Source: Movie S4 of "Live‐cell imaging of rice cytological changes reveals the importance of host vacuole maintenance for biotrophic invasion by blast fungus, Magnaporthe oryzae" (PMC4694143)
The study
The authors film rice leaf sheath epidermal cells during infection, using fluorescent rice lines and fungal strains, to follow host compartments (cytosol, vacuolar membrane, plasma membrane) alongside the invasive hyphae growing inside the cells.

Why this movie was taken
It follows a secreted fungal effector, Pwl2, as a way of viewing the host cytosol in rice that carries no fluorescent label of its own. The fungal strain carries two constructs, both driven by the PWL2 promoter: free GFP (green), which reports PWL2 expression in the fungus, and Pwl2:mCherry (magenta), which reports where the effector protein is; Pwl2 is a symplastic effector, a type that moves into host cells. Single panel, both channels superimposed, each frame a projection of a confocal z-series of sliced inner epidermis. 32 images, one every 30 min, from 22 h post inoculation for 15.5 h. Scale bar 20 µm.

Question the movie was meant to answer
Where is the Pwl2 signal in the rice tissue relative to the fungus, and does its distribution within host cells change over time?

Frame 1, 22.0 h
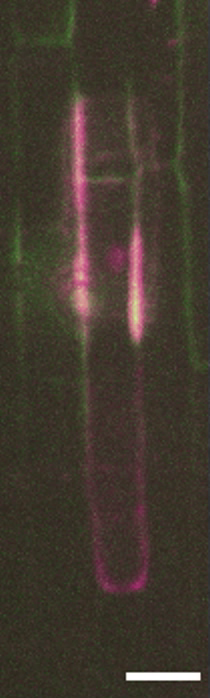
The system is a living rice sheath epidermal cell early in blast infection. In a healthy cell, a large central vacuole presses the cytosol into a thin layer against the wall. *M. oryzae* enters from an appressorium and grows as invasive hyphae, which earlier work shows are wrapped in host-derived membrane while the host is still alive. Symplastic effectors such as Pwl2 cross into the host cytosol, whereas free GFP stays inside the fungus. Mismatch between the two therefore separates delivered effector from fungal cells, and Pwl2:mCherry outlines the cytosol of this unlabelled rice.

At 22 h, effector has apparently already reached the host. Pwl2:mCherry lines the long sides and rounded far end of one cell with little matching GFP, and the dark interior suggests an intact vacuole confining the cytosol to the periphery. A faint, GFP-free body about 5 µm across is probably the host nucleus with its surrounding cytoplasm. No branched, GFP-filled hypha is evident yet. The intense streaks on the side walls carry both channels, and one continues past the cross-wall, so they may be wall autofluorescence, perhaps a defence response, although hyphae or effector-rich cytoplasm there cannot be excluded. The dim outlines of neighbouring cells are probably wall autofluorescence too.

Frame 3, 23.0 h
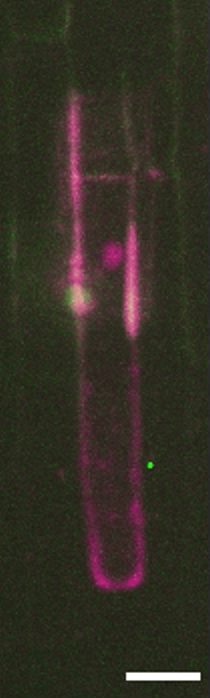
The rice cell is accumulating effector: over this hour Pwl2:mCherry brightens steadily along the rounded far end, the lower side walls and the body near the entry region, while the wall streaks do not brighten, so a simple rise in detection is unlikely. The most likely cause is continued secretion from the fungus and translocation into host cytosol, with slow mCherry maturation perhaps contributing. The cross-wall also gains signal, suggesting that the cytosol lining this end of the cell is filling too. The lumen stays dark apart from faint patches that may be cytoplasmic strands, consistent with an intact vacuole.

The compact body is now clearly delineated, strengthening its reading as the host nucleus; fusion protein probably enters it, although surrounding cytoplasm could contribute. On the opposite side wall, a roughly 7 µm GFP-positive patch becomes distinct and is a good candidate for the appressorium or entry site. No hypha is visibly growing through the lumen, so effector reaches far beyond any fungus visible here.

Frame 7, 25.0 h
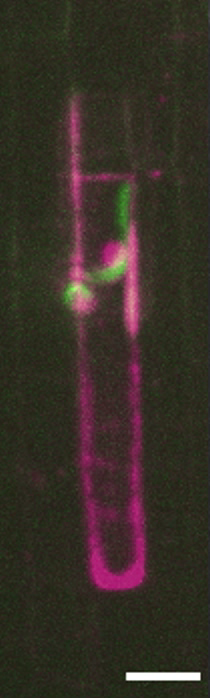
The fungus is now visibly invading the lumen of the rice cell. A GFP-filled hypha shows faintly beside the entry patch at 23.5 h, spans the cell by 24.0 h, then bends along the opposite side and nearly reaches the cross-wall by 25.0 h, its tip advancing roughly 10 µm per half hour late on. Its origin strongly supports the patch as the entry site, and its GFP shows PWL2 promoter activity. This slender, unbranched filament is probably the primary hypha.

Effector was therefore spread through the host before this hypha crossed it. Pwl2:mCherry keeps rising, and the layer at the far end thickens, perhaps because cytoplasm pools there, although its signal reaches the display limit by about 24 h and broadening cannot be excluded. The dark lumen suggests an intact vacuole. The faint cross-bands brighten but keep their positions, so they are probably stable transvacuolar strands or ridges of cortical cytoplasm. The presumed nucleus stays in place as the hypha curves past; their pale overlap could be projection or a local effector concentration. The wall streaks fade in both channels while the host cytosol brightens, which favours bleaching autofluorescence over delivered effector.

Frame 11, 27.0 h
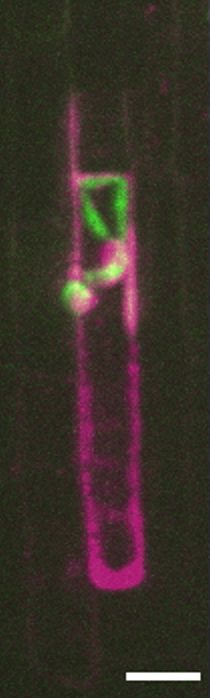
The fungus is colonising the near end of the rice cell. The hypha reaches the cross-wall by 25.5 h, turns along it, spans most of the cell's width by 26.0 h, then nearly stalls at the opposite corner. It seems to be deflected by the wall rather than crossing it. A second GFP-filled segment appears as a faint stub beside the presumed nucleus at 26.0 h and is about 9 µm long by 26.5 h. By 27.0 h it extends nearly to the first hypha's stalled end. It is probably a new branch, although the nucleus hides its origin and the first tip may contribute by turning back.

The older bend brightens in both channels, perhaps from continued PWL2 expression plus effector concentrated nearby; a biotrophic interfacial complex is possible but unresolved. Pwl2:mCherry still lines a dark lumen and pools at the far end, consistent with an intact vacuole. A lateral neighbour, whose end lies beyond the far end of this cell, gains a faint Pwl2:mCherry outline. It rises only in the mCherry channel while wall autofluorescence fades, so a little effector has probably crossed into the neighbour's cytosol. Movement of Pwl2 into uninvaded cells is known from other infections [PMC8248803].

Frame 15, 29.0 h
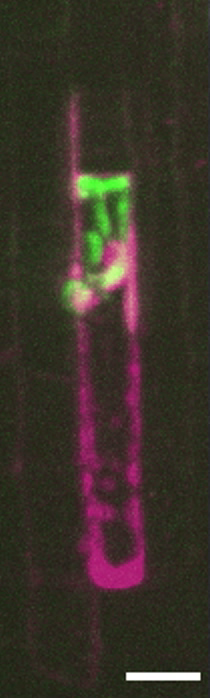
The fungus shifts from slender extension to bulky growth, consistent with the primary hypha differentiating into bulbous invasive hyphae, as known from other blast infections. Swelling starts at the corner where the first tip stalled (27.5 h), appears at the opposite corner by 28.0 h, and joins into a bar about 5 µm thick along the cross-wall by 29.0 h, roughly double its former width. A further GFP-filled segment appears beside the presumed nucleus at 27.5 h and becomes a stout body about 9 µm long by 28.5 h; it is probably a new branch or cell, its origin hidden by overlap.

These growing parts carry strong GFP but little Pwl2:mCherry, so PWL2 is probably expressed there while effector is exported rather than retained. The older bend remains rich in both. The host cytosol becomes more clumped, and a small ring between the fixed cross-bands, faint until now, sharpens toward the far end by 29.0 h, probably from cytoplasmic strand or vacuole remodelling. The dark lumen and steady far-end pool, about 7 µm deep from 28.0 h, argue against vacuole rupture. The lateral neighbour's Pwl2:mCherry outline keeps strengthening, supporting slow effector spread into it.

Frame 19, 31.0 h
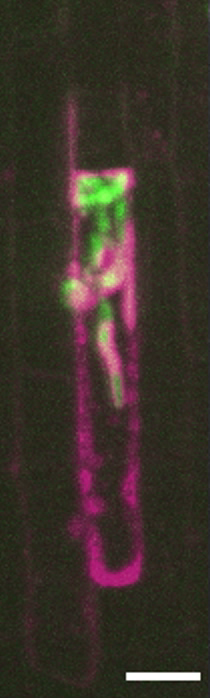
The fungus opens a second front toward the uninvaded end of the rice cell. A GFP-filled stub emerges beside the older bend at 29.5 h and advances about 7–8 µm per half hour, reaching roughly 30 µm by 31.0 h; it is probably a new branch, although overlap hides its origin.

Pwl2:mCherry forms a thin rim around the lower part of this hypha by 30.0 h, stronger on one flank, and by 31.0 h lines both flanks and closes around the tip, while the base stays GFP-rich. This fits host cytoplasm wrapped round a hypha that pushes into the vacuole's space, as described in other infections [PMC8248803], although effector held between hypha and host membrane could contribute.

At the cross-wall, the fungal bar becomes broader and lobed, consistent with bulbous growth, while a Pwl2:mCherry rim brightens around it. The presumed nucleus narrows from a round to a slim, oval body among the hyphae, perhaps squeezed or partly hidden by them. The far-end pool thins from about 7 to 5 µm at the same time, and the small ring disappears. Host cytosol is therefore probably being redistributed toward the hyphae, though effector loss or dilution is possible. The persistent dark lumen still favours an intact vacuole.

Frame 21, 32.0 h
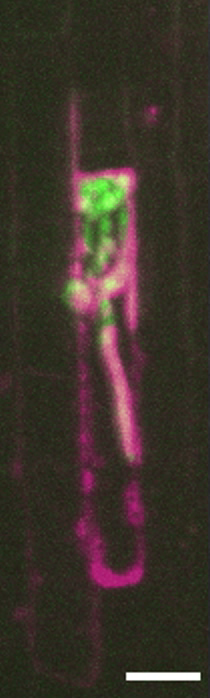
The second-front hypha keeps growing toward the uninvaded end, advancing about 8 µm and then 6–7 µm per half hour to reach over 40 µm, and it slants until its tip meets the side wall. Pwl2:mCherry now follows almost its whole length and is offset toward that wall near the tip, strengthening the idea of a host cytoplasmic sleeve. Effector held in or around the hypha could also explain the pale overlap.

The peripheral host cytosol becomes patchier, with a gap just ahead of the tip by 32.0 h, probably because cytoplasm is drawn toward the hypha. The far-end pool now holds steady, however, so it is not draining continuously. The dark lumen again favours an intact vacuole.

At the near end, the bulbous mass becomes more compact and lobed, and another GFP-positive strand appears between it and the entry region, suggesting further branching. The presumed nucleus breaks into patches and can no longer be picked out by 32.0 h; it may be displaced, covered by hyphae or degenerating. The lateral neighbour keeps its Pwl2:mCherry outline. Small mCherry-channel spots in neighbouring cells shift and brighten with no GFP match; these may be effector in mobile cytoplasm, but autofluorescent bodies are possible.

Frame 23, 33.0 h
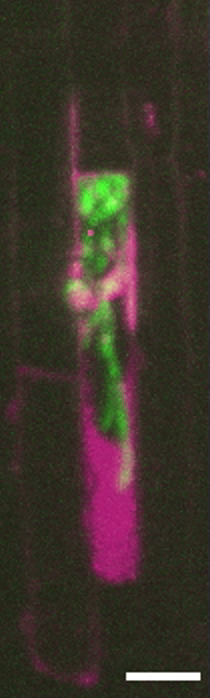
The host vacuole is probably shrinking fast while the effector-bearing cytosol expands. The far-end pool doubles in depth to about 9 µm by 32.5 h with a concave front, like fluid against a vacuole's rounded end, and by 33.0 h Pwl2:mCherry fills roughly the far 40 µm of the cell. Its sharp front and the dark space still beside the hyphae favour a retreating tonoplast over complete rupture, which should spread effector throughout the lumen; vacuole shrinkage before rupture is known from other blast infections [PMC8248803]. The far end also narrows from about 17 to 14 µm and draws in by 1–2 µm by 33.0 h, so the cell is probably losing turgor, or its protoplast is pulling back.

Pwl2:mCherry leaves most of the second-front hypha by 32.5 h and the near-end rim by 33.0 h, suggesting cytosol is also being redistributed. The exposed GFP-filled hypha supports the earlier host-sleeve reading. Its tip keeps growing, but slows to about 5 and then 3 µm per half hour and enters the filled region. A short lateral projection near its base and a second tip alongside it suggest branching.

At 33.0 h the lateral neighbour's outline brightens at both ends while its sides dim, so its effector-bearing cytosol may have shifted, or the tissue moved in depth as the invaded cell softened.

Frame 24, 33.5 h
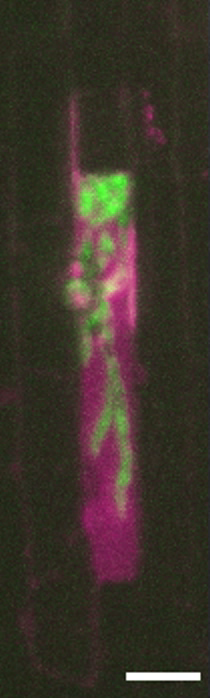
The rice cell's central vacuole has probably collapsed. Pwl2:mCherry now fills almost all the lumen from the far end back to the entry region, including space beside the hyphae that was dark half an hour ago. The far-end signal also dims, as expected if concentrated cytosol mixes with vacuolar contents, although leakage could contribute. The last note's preference for a retreating tonoplast over rupture therefore held only briefly: shrinkage was probably the prelude to rupture. The effector still stops sharply at the cell's edges, so it has not been lost in bulk. That does not prove a sound plasma membrane, which in other blast infections becomes permeable around vacuole rupture [PMC8248803]; the wall, with closed plasmodesmata, may hold it in.

The second-front hypha is now clearly forked, confirming branching. Its leading tip advances about 7 µm, and the other branch splays toward the opposite side, perhaps freed as the vacuole gave way. The small branch at its base lengthens along the side wall below the entry site. GFP drops only near the hypha's base and stays strong in the forked part and the bulbous mass, so the fungus is growing through the host's collapse.

The lateral neighbour's ends dim again, but its outline stays at about three-quarters of its earlier strength: only the flare was brief, and some effector probably remains there.

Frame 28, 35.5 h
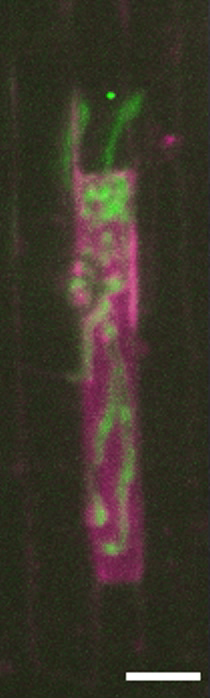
The fungus is now leaving its collapsed first host cell by three routes. A faint GFP signal appears beside the side wall near the cross-wall at 34.0 h and lengthens along it, reaching both sides of the wall streak by 35.0 h, so it may cross a second wall or simply overlap it. A separate hypha emerges beyond the cross-wall at 34.5 h, reaching about 16 µm by 35.0 h and 22 µm by 35.5 h. The third is the branch running along the side wall below the entry site: it turns outward at 35.0 h and reaches about 6 µm into the lateral tissue, where the neighbour's upper cross-wall meets this cell. In other blast infections, hyphae cross at pit fields containing plasmodesmata, but that cannot be resolved here.

The new hyphae make GFP, so PWL2 is active, yet Pwl2:mCherry does not visibly fill their host cells. Effector may be below detection, or mCherry may lag GFP in maturing.

In the first cell, the leading forked tip runs another 10 µm by 34.0 h, then the tips hook or swell and stall by 34.5 h. GFP in the bulbous mass falls by about a quarter while the stalled tips stay bright. Pwl2:mCherry still fills the lumen to its edges, so two hours after vacuole collapse it has not been lost en masse. The lateral neighbour's faint outline keeps declining.

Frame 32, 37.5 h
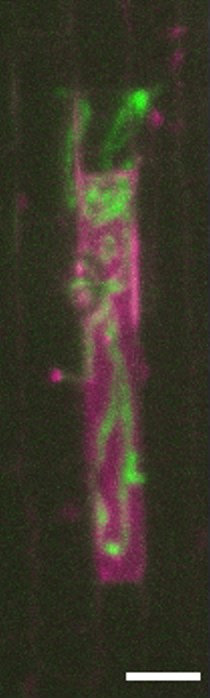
The fungus is establishing itself beyond its first rice cell, and at one exit it now shows focal effector delivery. The branch crossing sideways below the entry site lengthens from about 6 to 9 µm, and a compact Pwl2:mCherry spot with no GFP match appears at its tip by 36.5 h, then brightens nearly threefold by 37.5 h. This is probably a new biotrophic interfacial complex, which forms with each newly invaded cell in other infections [PMC8248803]; it would mean secretion into a living neighbour has begun.

Along the far half's other side wall, a new GFP-rich growth point appears by 36.0 h, lengthens to about 8 µm along the wall by 37.0 h, and projects a few micrometres past the effector-filled lumen by 37.5 h. It is probably entering the neighbour there, though projection cannot prove a crossing. Another small GFP-positive bud appears beyond a cross-wall corner at 37.5 h.

The hypha past the cross-wall gains little length at first and thickens; its tip then swells and brightens strongly, with a thin extension just beyond it by 37.5 h, perhaps the start of another wall crossing. Strong GFP at these sites suggests PWL2 is active during new invasion. The mCherry spot near that tip resembles drifting bodies present there since early in the movie, so it is weaker evidence of delivery.

Pwl2:mCherry does not fill the neighbours, and the first cell's lumen still retains its effector.

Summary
The blast fungus delivers Pwl2 into a living rice cell whose vacuole confines the cytosol to a thin layer, then grows through that cell and leaves after its vacuole fails. At 22.0 h Pwl2:mCherry already lined the host periphery. A GFP-filled hypha crossed the lumen by 24.0 h and reached the cross-wall by 25.5 h. Bulbous growth followed from 27.5 h, and a second hypha grew toward the uninvaded end from 29.5 h, gaining a Pwl2:mCherry rim on both flanks that was probably a host cytoplasmic sleeve. The presumed nucleus was no longer distinct by 32.0 h. At 32.5–33.0 h the sleeve signal faded, the far-end cytosol expanded and the far end narrowed, consistent with a shrinking vacuole and lost turgor. By 33.5 h effector filled almost the whole lumen, probably because the vacuole had ruptured. The forked hypha kept growing, then stalled by about 34.5 h. GFP-positive hyphae appeared beside the side wall at 34.0 h, beyond the cross-wall at 34.5 h and sideways below the entry site at 35.0 h. This last one carried a brightening Pwl2:mCherry spot at its tip from 36.5 h. The first cell still retained effector.

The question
Pwl2:mCherry lies mainly in the cytosol of the invaded rice cell, well beyond the GFP-filled fungus, and its distribution changes. It lines a dark lumen at 22.0 and 27.0 h, also surrounds the hypha at 31.0 h, and fills the lumen from 33.5 h through 37.5 h with sharp edges. The movie answers clearly for this one cell that effector spreads outside the fungus and then redistributes. It answers only partly what drives the change: without a tonoplast or plasma-membrane marker, vacuole shrinkage and rupture are inferred, though a companion movie with a labelled vacuolar membrane shows shrinkage and then collapse. A weak outline of a lateral neighbour rose in the mCherry channel alone while wall autofluorescence faded, so some effector probably spread there before any hypha arrived. Signal overlapping hyphae cannot be assigned to either side in projections.

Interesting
Host cytosol expanded at the far end for up to an hour before the lumen filled, while the sleeve signal faded and the cell narrowed. Vacuole shrinkage before rupture is known in this disease [PMC8248803]; the loss of turgor between 32.5 and 33.0 h is my inference, held with moderate confidence. A tonoplast and a plasma-membrane marker imaged every few minutes would show whether water leaves through a failing membrane before the vacuole breaks.

GFP fell in the bulbous mass and entry region after vacuole collapse, but stayed strong at the forked tips and was bright in several emerging growth points. A destabilised reporter has shown PWL2 expression falling in dead first cells and rising on entry into neighbours [PMC8035637]; this movie fits, with the added suggestion that tips about to leave keep the promoter active. Confidence is moderate to low because free GFP is stable and pH and depth matter.

The neighbour's outline rose from about 25 h, levelled off at 30–32.5 h and fell to under half by 37.5 h. Effector may have moved in through plasmodesmata until they closed, as is inferred in dying invaded cells [PMC4802709], and then been degraded or bleached; confidence is moderate for the spread and low for the cause of the fall. An uninfected control, a non-mobile large effector fusion, and photobleaching of the neighbour before and after collapse would test it.

